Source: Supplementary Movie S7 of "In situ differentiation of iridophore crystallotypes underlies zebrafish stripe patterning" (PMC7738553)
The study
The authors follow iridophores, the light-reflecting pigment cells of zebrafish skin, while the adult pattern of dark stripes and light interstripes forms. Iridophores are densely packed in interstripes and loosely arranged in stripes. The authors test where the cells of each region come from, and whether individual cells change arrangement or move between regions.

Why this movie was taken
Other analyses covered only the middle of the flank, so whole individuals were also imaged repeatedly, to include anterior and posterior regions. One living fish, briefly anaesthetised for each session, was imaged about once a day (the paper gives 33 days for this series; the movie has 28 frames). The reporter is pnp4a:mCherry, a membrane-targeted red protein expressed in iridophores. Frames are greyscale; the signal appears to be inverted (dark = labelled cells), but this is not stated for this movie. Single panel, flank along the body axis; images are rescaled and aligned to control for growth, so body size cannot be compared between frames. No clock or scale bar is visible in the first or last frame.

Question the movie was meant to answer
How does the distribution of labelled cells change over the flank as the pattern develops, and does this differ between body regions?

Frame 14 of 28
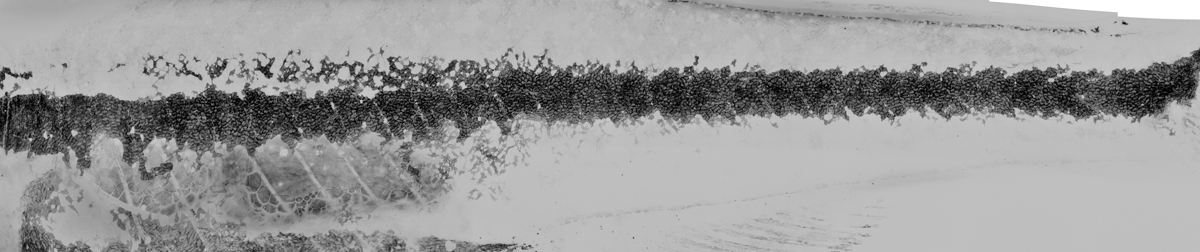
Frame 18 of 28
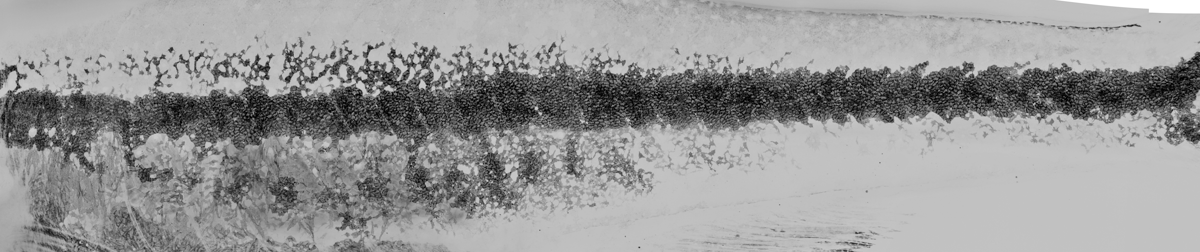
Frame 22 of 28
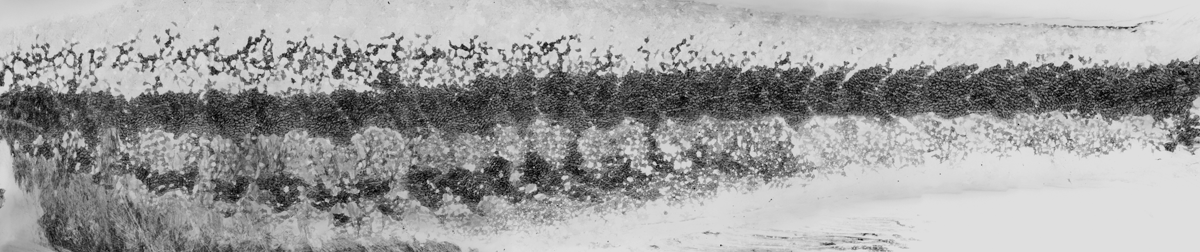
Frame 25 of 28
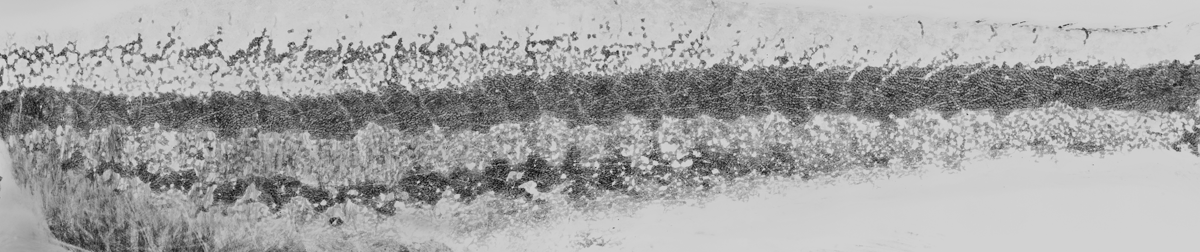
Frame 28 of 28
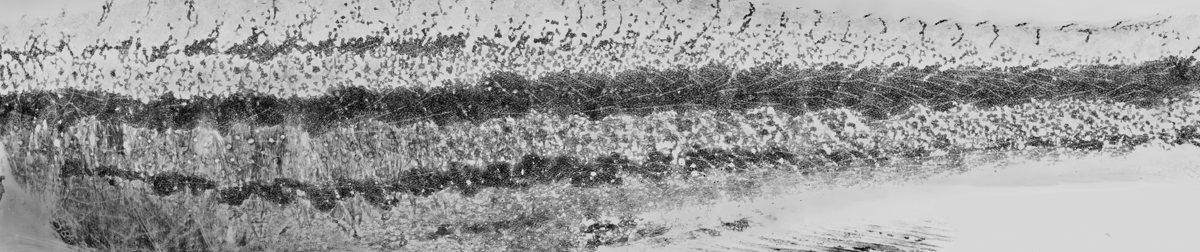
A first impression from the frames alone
Unlabelled holes persist between dense patches for days, then close almost at once. Seen: a sharply outlined unlabelled hole beside a dense patch keeps nearly the same relative position from about frame 19 to frame 27, and a second lies just ventral and caudal to it by frame 23. Surrounding iridophores pack but do not enter them. At frame 28 only a small slit remains near the first site and the second is no longer distinct. Inference: something unlabelled, perhaps a melanophore or group of them, occupies the space and blocks packing until it leaves, dies or is covered. Closure would then be limited by the occupant, not by iridophore supply. An alternative is an overlying structure that shifted.

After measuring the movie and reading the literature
Persistent holes in a forming light skin stripe
As a second light stripe forms on a young zebrafish, two small patches without labelled reflecting cells stayed in place for days; one was mostly lost between the last two images and the other ended up outside the band, which would fit the known clearing of black pigment cells from light stripes, though no black cells were imaged in this fish.

What this movie cannot test comes first. It carries only the iridophore label, so whether anything occupies the holes, and whether an occupant limits closure, is untested.

As the second ventral interstripe forms, dense iridophore patches merge into a band with unlabelled holes inside it. The first reader picked two and proposed that something unlabelled holds each open until it leaves. Both holes do persist for days (2 of 2), but only one is lost as described (1 of 2).

Hole A sits between two dense patches at nearly the same place in frames 18-27. Bright pixels in its box vary between 88 and 137 in frames 22-27, then fall to 23 at frame 28. A slit and a pale cleft open to the dorsal stripe remain. Image shifts in that interval are 2-4 px, too small to explain the loss, though local match at A is weak, 0.54.

Hole B behaves differently. Holes are near its site from about frame 19. By frame 24 it has joined the pale ventral stripe, and it ends outside the dense band as the band's lower edge moves dorsally. It is excluded, not closed.

'Almost at once' means between two sessions. By-eye matching to labelled days in Supplementary Fig. 5 suggests about one day, an inference.

Total hole area falls late in this fish, from 638 to 431 to 288 px over frames 26-28, but it also dipped to 309 at frame 22 and recovered, and exposure affects the threshold. I therefore do not claim band-wide clearing. In Movie S6, similar holes are visible and their area falls from 634 to 49 px over frames 23-29, with the same caveat. A survival count was discarded because random sites passed too often.

Melanophores are the likeliest occupants. Gaps in the iridophore sheet coincide with melanophores by eye in Supplementary Fig. 5e, and published work reports that melanophore centres rarely overlap iridophores and that interstripe melanophores are cleared. Against this, wild-type melanophores are reported largely absent from the future second interstripe. An empty gap filled by local proliferation also fits hole A. In larger experimental gaps, iridophores fill in over days while melanophores stay or join stripes.

The source paper follows a different, larger hole in this fish (Supplementary Fig. 5d). The finding looks like a small case of known melanophore-iridophore exclusion. Imaging both cell types every few hours around closure would decide which moves first.

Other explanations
1. Empty gap between neighbouring dense patches, closed by local proliferation and new differentiation (about 28%). For: A lies between two patches that merge; the source reports in-situ differentiation and proliferation building the second interstripe. Against: a sharp persistent edge for about nine sessions while surroundings pack. Untested.

2. Pigment state: melanin masks fluorescence, so contracted melanosomes would shrink a hole without closure (about 8%). For: small bright dots in the analysed region rise from 209 to 281 between frames 27 and 28, and a bright slit remains at A. Against: dots inside the band do not rise (77 and 77), and A's site becomes dark with iridophore-like texture. Whether epinephrine was used for this series is not stated in the passages read.

3. Overlying structure, scale, exposure or misalignment (about 6%). For: scales form around now, exposure differs, and the match at A is weak (0.54). Against: residual shifts are 2-4 px and A keeps its place between the same patches for nine frames.

4. Another unlabelled occupant such as a xanthophore cluster, gland or sensory structure (about 3%). No evidence either way.

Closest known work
Nearest: PMC3667786 (passages read). Melanophores migrate to or differentiate in iridophore-free sites and their centres rarely overlap iridophores; competition for a substrate is proposed. Same exclusion; differs in using ablation and mutants, with no hole followed to closure in the passages read.

PMC4764569 (passages read): interstripe melanophores are cleared through airinemes and Delta-Notch and persist when this is blocked. Same process only if the occupants are melanophores; differs in concerning mainly early larval melanophores near the primary interstripe.

PMC4853480 (passages read): iridophores fill iridophore-free gaps over days while larval melanophores in the gap stay put and some join dark stripes. Same sequence; differs in scale (whole segments after drug treatment).

PMC7738553 (source, opened): new dense iridophores after melanophore loss in mitfa-vc7 fish.

PMC6161917 (passages read): secondary interstripe growth. PMC4446668 and PMC5155543 seen in search results only.

Left as new: day-by-day position of two small holes in one second interstripe, one lost and one excluded.

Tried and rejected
Hole-survival counts by local registration: random sites passed 35-67% of the time. Band-wide hole area as proof of late clearing: it also dips at frame 22 and depends on exposure. Stepwise shrinkage of A: box includes a neighbouring hole early on. Late box area for B: includes ventral stripe. Cell-texture spectrum to date the last interval: too coarse. Image shift as cause of A's loss: only 2-4 px. Dot count as sign of pigment contraction: no rise in the band. Searches for macrophage-relay and ectopic-melanophore-death papers gave no closer match in the open corpus.

